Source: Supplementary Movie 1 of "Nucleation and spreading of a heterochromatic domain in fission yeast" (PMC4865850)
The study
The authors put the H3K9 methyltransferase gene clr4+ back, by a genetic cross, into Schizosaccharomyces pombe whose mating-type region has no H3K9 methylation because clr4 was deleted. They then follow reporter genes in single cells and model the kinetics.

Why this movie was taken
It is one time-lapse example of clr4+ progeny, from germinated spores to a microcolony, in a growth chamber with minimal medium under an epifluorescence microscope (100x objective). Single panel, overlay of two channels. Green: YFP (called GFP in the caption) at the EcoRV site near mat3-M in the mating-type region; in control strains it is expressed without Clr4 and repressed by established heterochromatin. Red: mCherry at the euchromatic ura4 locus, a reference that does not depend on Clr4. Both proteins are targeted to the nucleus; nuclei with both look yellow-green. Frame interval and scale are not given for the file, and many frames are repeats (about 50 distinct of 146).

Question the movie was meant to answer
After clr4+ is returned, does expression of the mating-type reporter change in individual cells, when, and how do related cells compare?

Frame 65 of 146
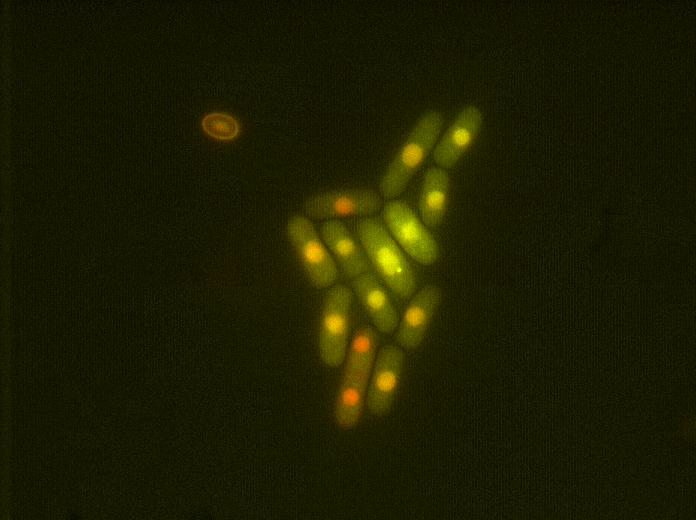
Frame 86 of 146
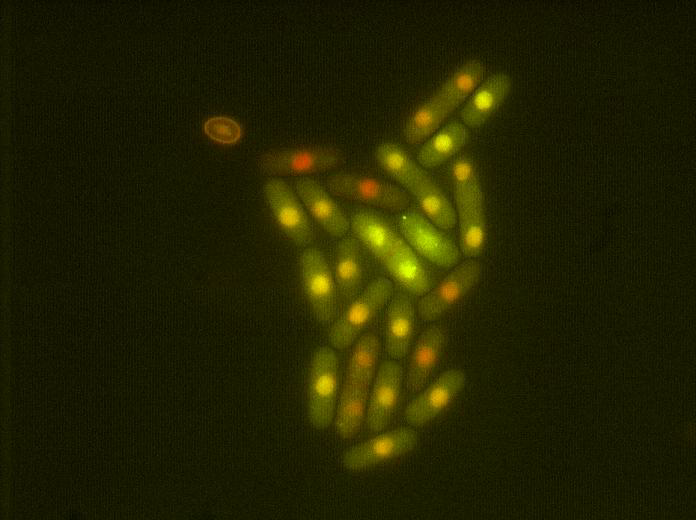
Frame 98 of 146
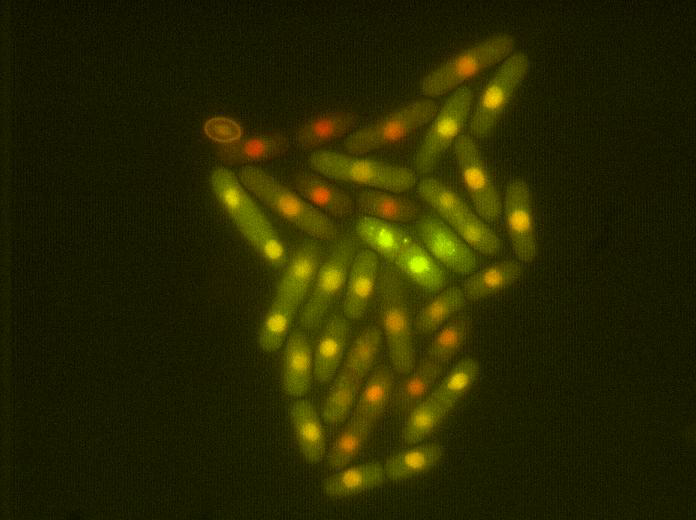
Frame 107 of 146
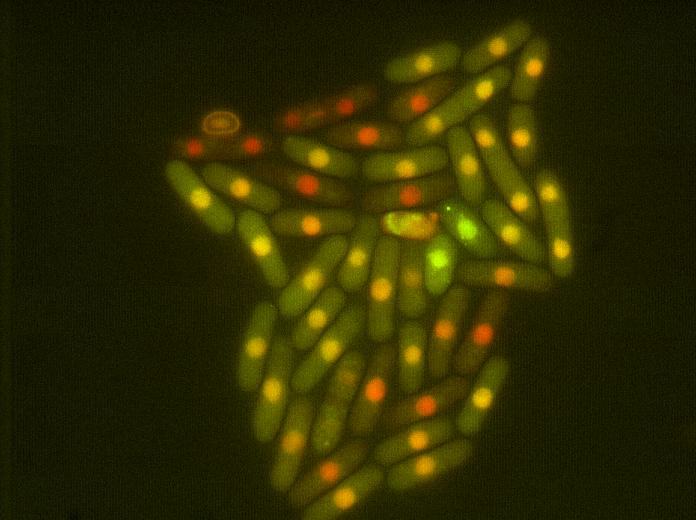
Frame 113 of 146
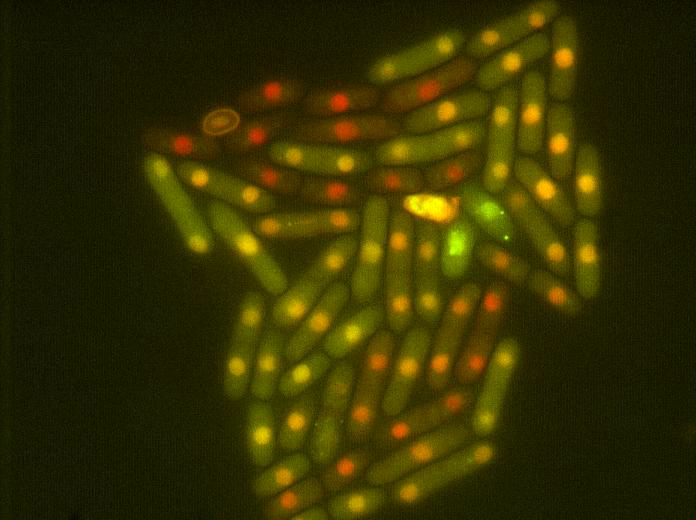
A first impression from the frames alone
The second deep loss of YFP occurs in the niece of the first silent cell, so losses may cluster in families. Seen, tracing by position: the far-tip cell that loses YFP around frames 79-86 appears to be a daughter of the sister of the first silent cell. That sister had regained YFP by frame 65. The two losses treated as separate in the notes thus share a mother that was YFP-low at frames 50-54. Inference: the apparently reactivated sister may have carried a hidden predisposition, such as residual methylation, bound Swi6 or histone deacetylase, or a partly nucleated cenH, that made later silencing more likely. If so, establishment is not memoryless and YFP level alone hides an intermediate chromatin state. With only two such events, chance remains possible.

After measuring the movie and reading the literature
Two silencing losses are kin; clustering unproven
In one yeast colony the far-tip cell that dims its yellow reporter is a niece of the first fully silenced cell, but similar losses arise in other branches, half of the niece's descendants are bright again, and the kinship is no closer than chance would give.

The tests that would decide this finding, kin statistics over many colonies and a reporter at the nucleation site cenH, cannot be run: the only other movies are the two channels of the same colony. The kinship test that can be run came out against clustering.

What is seen. Every nucleus was followed from the two founders in the separate green and red movies, with crowded divisions set by hand. The first deeply silent cell, near the spore, has a sister that regained YFP (52 to 70 by frame 65). One daughter of that sister is the far-tip cell that dims from 88 to 63 between frames 71 and 83. It is a niece of the silent cell, as the first reader said.

What does not hold. There are at least four losses, not two: 9 of 44 growing cells have YFP at or below 40 at frame 107, from three of five clades. Losses placed at random on this tree give a pair this close in 40% of draws, or 12-32% with other event lists. Only by ignoring the other losses does it reach 3%. Six of eight descendants of the recovered sister are bright at frame 107. One observation leans the other way: the four dimmest of eight cells at frame 50 are those that are later low in themselves or in descendants. This was noticed afterwards, and one of them had stopped dividing.

The niece's own family split. One daughter gave two silent cells (29, 31). The other fell to 44, then gave two daughters that rose to 68 and 62. I first took this as a wavering state. Further measurement weakens that: only 1 of 8 dim mothers had all-bright descendants, the rise ranks third and fifth among 62 daughters, mCherry fell meanwhile, and dips that recover occur in two other cells. The paper's Fig. 2 shows that fully ON cells already vary widely. Promoter noise is therefore the simpler reading of this one dip.

Best account. Silencing strikes at scattered points of the tree, and two of several events fell near each other. This agrees with the source paper's 9 events in 72 divisions and its argument for rare stochastic events. Its two-reporter experiment makes a hidden cenH-first state plausible, but this movie neither shows nor excludes it. Fluctuating or intermediate silencing is known from spreading reporters in fission yeast and from establishment in budding yeast. What remains new is small: an explicit pedigree of this colony with a negative kinship test, and one branch worth checking in more colonies.

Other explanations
1. Inherited predisposition (residual H3K9me, Swi6, partly nucleated cenH): about 15-20%. For: B11 was dim; the frame-50 ranking above; the paper's two-reporter strains show silencing at cenH first and more frequent EcoRV silencing afterwards. Against: no excess of close pairs; B111's daughters reached 84-88 before one dimmed; most of B111's descendants (6 of 8) are bright. Untested: no cenH reporter here, no Clr4 chromodomain mutant, no other colony.

2. Reversible partial silencing in the far-tip branch: about 25%. For: B11111 dimmed alongside B11112, then its daughters brightened. Against: among 8 growing mothers whose YFP was under 0.80 of the colony median before dividing (nested relatives included), 1 of 8 had all-bright descendants; 7 of 8 had low or intermediate ones. The rise is at the edge of normal change and mCherry fell at the same time.

3. Promoter noise or slow YFP turnover in cells that were always ON: about 55% for B11111's dip. For: of 10 growing cells whose YFP fell 25% or more by the end of the cycle, 3 (B11111, B2111, B11121) gave only bright descendants, so dips that recover are not special to this branch. Fig. 2b shows a broad ON distribution in clr4-deleted cells. Against: no clr4-deleted time-lapse to measure noise.

4. One of two replicated copies silenced, so one daughter recovers: about 15% for B11. It does not fit B11111, which kept falling for a cycle before both daughters rose.

5. Tracking error, under 5% for the niece relation: each link was followed in consecutive distinct frames.

6. Focus, bleaching or colour mixing, under 5% for the deep losses: neighbours A111 and A1111 stay at 75-102 and the green-only movie agrees. For the small recovery of B11111, focus or nuclear size cannot be fully excluded.

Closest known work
NEAREST: PMC4865850 (source, opened): same cells; stochastic loss, count of events, and a cenH-first intermediate that favours later EcoRV silencing. What is left: the explicit pedigree of this colony and the null kinship test.

PMC6070336 (Greenstein 2018, opened by passages): S. pombe reporters with intermediate states that fluctuate over time in single cells. Same kind as a dim-then-bright branch. Differs: strong fluctuation is in ectopic and delta-REIII strains, wild-type MAT varies narrowly; follows old-pole cells, not whole pedigrees or establishment after clr4+ return. What is left: one branch (one dim cell and its two daughters) during establishment.

PMC7398696 (eLife 2020, opened by passages): budding yeast silencing forms through partly repressive intermediates over several cycles. Differs: Sir system, RNA counts, no kinship.

PMC3699475 (PLoS Biol 2013, opened by passages): multi-generation tracking of budding yeast silent regions with reversible changes. Differs: organism, not establishment.

Osborne 2009 and 2011 and Xu 2006 are cited in those papers; not opened.

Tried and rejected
- Tests needed and not possible here: kin statistics over many colonies; a cenH reporter; a clr4-deleted time-lapse for reporter noise; a Clr4 chromodomain mutant.
- Kinship test: run, came out against clustering unless later losses are ignored.
- Dim mother against fate: 8 dim mothers, 1 with all-bright descendants. Rise after division: within the top few of 62, not outside the spread. Dips of 25% or more: 10 cells, 3 with only bright descendants (B11111, B2111, B11121), 4 with only low ones (B2122, B11112, B1121, B112), 3 mixed (B11, B1111, B2121) (counted from a check dips and a check descendants).
- My earlier statement that mCherry hardly changed during the recovery is withdrawn; it fell by 17-21.
- Automatic lineage alone mislinked crowded divisions; divisions and some positions were set by hand.
- Overlay colours rejected as a measure.
- Swollen, bright or arrested cells A12, A21 and B22 left out of the statistics.

